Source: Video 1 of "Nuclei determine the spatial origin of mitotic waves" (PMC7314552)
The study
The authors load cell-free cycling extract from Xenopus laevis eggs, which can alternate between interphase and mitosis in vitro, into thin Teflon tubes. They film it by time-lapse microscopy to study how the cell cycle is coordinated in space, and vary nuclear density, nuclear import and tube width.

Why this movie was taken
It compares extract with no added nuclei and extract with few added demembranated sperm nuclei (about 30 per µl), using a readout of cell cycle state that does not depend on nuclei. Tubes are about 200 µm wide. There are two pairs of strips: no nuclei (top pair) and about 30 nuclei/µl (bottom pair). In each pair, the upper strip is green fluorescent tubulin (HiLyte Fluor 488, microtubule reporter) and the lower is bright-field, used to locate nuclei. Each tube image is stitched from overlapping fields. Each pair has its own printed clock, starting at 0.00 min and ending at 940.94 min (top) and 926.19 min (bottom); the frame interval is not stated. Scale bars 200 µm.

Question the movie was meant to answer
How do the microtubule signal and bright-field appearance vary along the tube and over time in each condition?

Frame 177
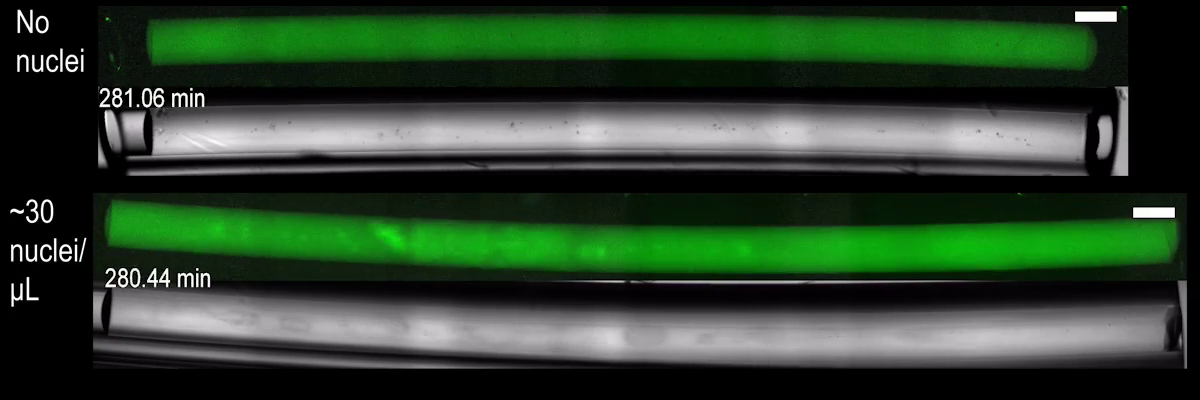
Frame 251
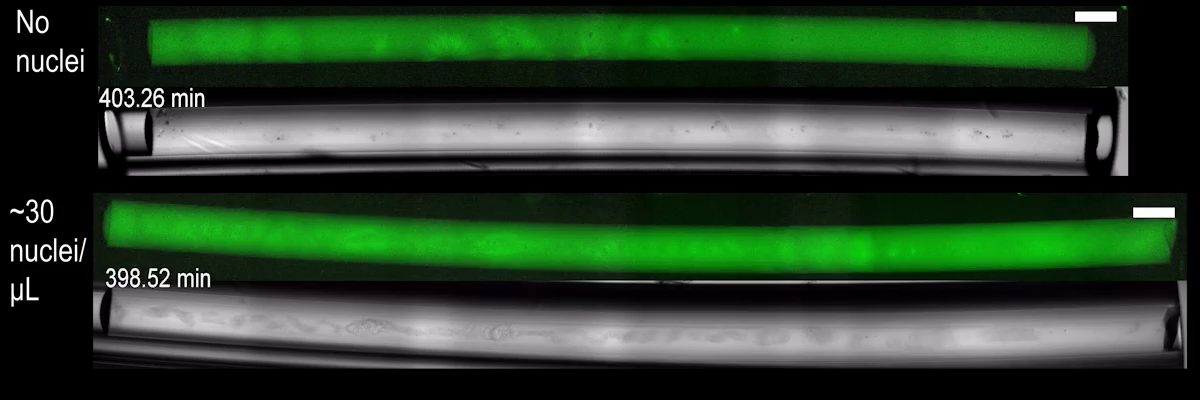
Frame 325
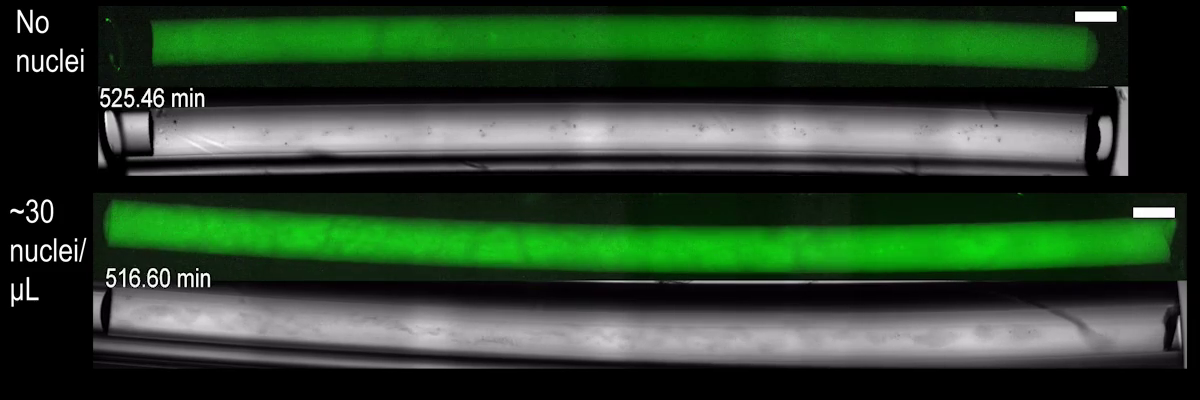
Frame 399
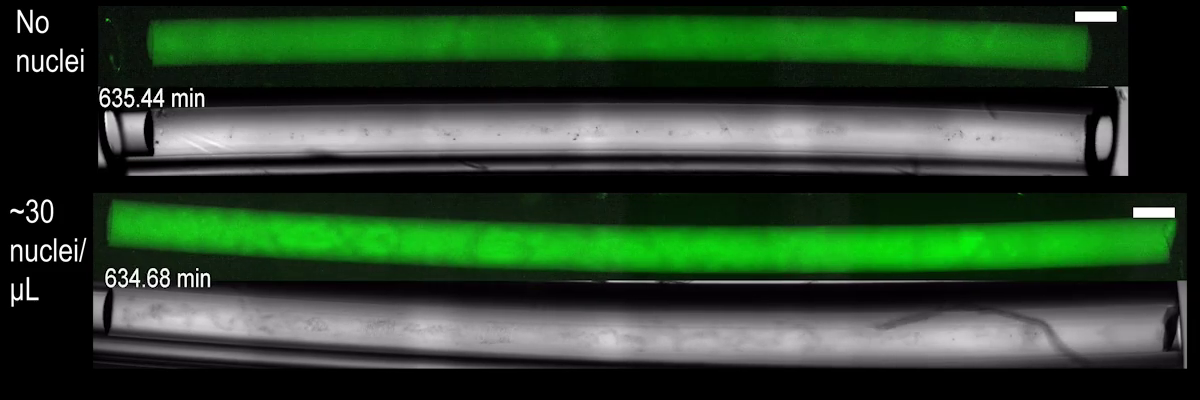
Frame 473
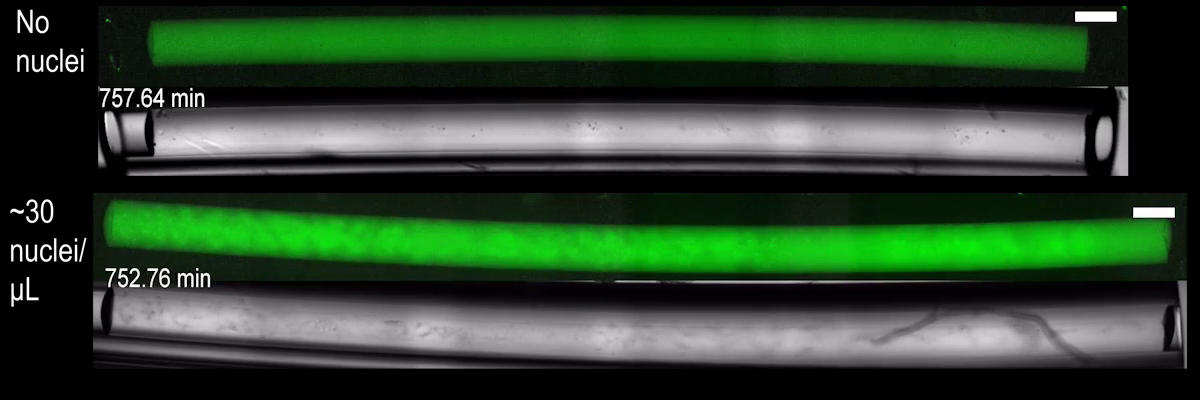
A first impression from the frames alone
Two inherited sites build ever larger mitotic tubulin bodies while outlying centres stay small. Seen: the two central condensations are compact at 184 min, larger and tapered at 369 min, about 200 µm long at 424 min, and very bright again near 502 and 716-742 min. Elsewhere mitotic cytoplasm shows only small foci, for example toward the nearer end at 476 and 553 min. Inference: chromosomes may have failed to segregate at these sites, so DNA re-replicates there each cycle, while centrosomes duplicate, separate and colonise the rest of the tube, perhaps partly without DNA. This would uncouple the chromatin pacemaker from microtubule organisation, because many territories would be asters without nuclei. A crowd of ordinary spindles trapped at one site is the main alternative.

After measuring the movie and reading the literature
Nuclear clumps stay put while asters spread
In one tube of frog egg extract seeded with very few sperm, two fixed sites of nuclear material build larger microtubule bodies over successive mitoses, while ordinary microtubule centres spread along the tube without nuclei visible at this resolution; whether DNA really stays behind was not tested.

What could not be tested comes first. This movie has no label for DNA or centrioles, so where chromatin goes is inference, and the one numerical prediction available, doubling of the tubulin bodies at each mitosis, failed.

What is seen is clear in one tube. A single focus becomes two asters within about ten minutes and two round nuclei within an hour. Both sites stay special for twelve hours. Windows over them are bright in 9 of 10 successive periods, other windows of the same tube in 0 to 3, and windows of the no-nuclei tube in 0 or 1. The bodies become larger between about 185 and 596 min: roughly 3.5-fold with my preferred illumination correction, and anywhere from 1.5- to 4.6-fold across three corrections. Per mitosis that is about 1.2-fold. Growth ends before the last mitosis, when the bodies are weaker, and longer mitoses may explain part of it.

In bright-field the two sites change from a few refractile lobes to clusters of many small vesicles, and their fine texture exceeds twice the tube median in all eight cycles measured. Spreading territories are mostly smooth grey patches. Exceptions are two brief outlying spots and a third granular cluster that forms beside the left site late on. The simplest reading is that nuclear material mostly stays in clumps while microtubule centres move away. Whether sisters fail to part or merely stay crowded, and whether small nuclei travel unseen, remains open.

Enlarging clusters or masses also occur in all three other movies opened, though fusion confounds the purified-DNA tube and growth in the dense tubulin tube is uneven. The authors plot a constant number of nuclei with rising size and label our two sites as nuclei; their period plot for sparse tubes and reporting form say nothing on nuclear fate. So part of this is already in the paper.

The nearest known work, Afanzar and colleagues, showed centrosomes duplicating and compartments dividing without nuclei, with weak pacing of mitosis. In their sperm extracts nuclei divided about 1.7-fold per cycle. What is left as new is narrow: in one undrugged sparse tube, nuclear clumps appear to stay and grow while asters spread. Labelling DNA and centrioles in sparse tubes would decide it: equal chromatin in outlying foci would refute it; DNA confined to the clumps and rising each cycle would establish it.

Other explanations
1. Many ordinary small nuclei and spindles crowded at one site: segregation works but daughters do not separate. For: many small vesicles, lumpy masses. Against: nothing decisive; needs a DNA label. ~0.4.
2. Aggregation or fusion. For: clusters drift together in the purified-DNA tube, where the largest body rises from 376 to 1345 px and then falls. Against: no visible nuclei arrive at these two sites. ~0.1.
3. DNA does reach outlying territories in small or out-of-focus nuclei. For: widefield 5x; dark patches; outlying granularity in 2 places. Against: patches smooth, mitotic foci weak. ~0.3.
4. Display or illumination artefact. For: growth factor varies with correction. Against: presence of the sites is unaffected (9 of 10 periods against 0-1 in the no-nuclei tube). <0.05 for the bodies, ~0.15 for the growth.
5. Longer mitosis gives larger bodies: dwell ~3 to ~14 min. Contributor ~0.3.

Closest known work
PMC7755385 (Afanzar et al. 2020; opened, passages): nearest. Same extract type; purified centrosomes duplicate and compartments divide without nuclei, also with aphidicolin, and pace mitosis weakly. So proliferating anucleate asters and a pacemaker separate from microtubule centres are known. Differs: there sperm nuclei divide with compartments, 1.71-fold per cycle.
PMC7314552 (source; opened): marks the nuclei at these sites and plots constant number and growing size in another tube.
PMC10911390 and PMC12516129 (abstracts only): asters independent of nuclei in fly explants; acentrosomal asters in Xenopus extract.
Left as new: only the coexistence, in one undrugged sperm-seeded tube, of nuclear clumps that stay and grow with centres that spread.

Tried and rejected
Doubling per mitosis: rejected (1.14-1.24-fold). Strict monotonic growth: not robust to illumination correction. Fixed-threshold areas: early asters and wave bands merge with bodies. Bright-field segmentation: seams; replaced by temporal texture. Counting territories: no clean trend, so no aster doubling rate is claimed. Dense tubulin tube: largest body 423 px at frame 74, 383 at 108, 727 at 142, 954 at 193, a rise but not monotonic; values after frame 200 reflect arrest and flat-field bias and are discarded. GFP-NLS counting: 7-18 objects, largest ~200 to >2000 px, crude threshold that may merge neighbours.

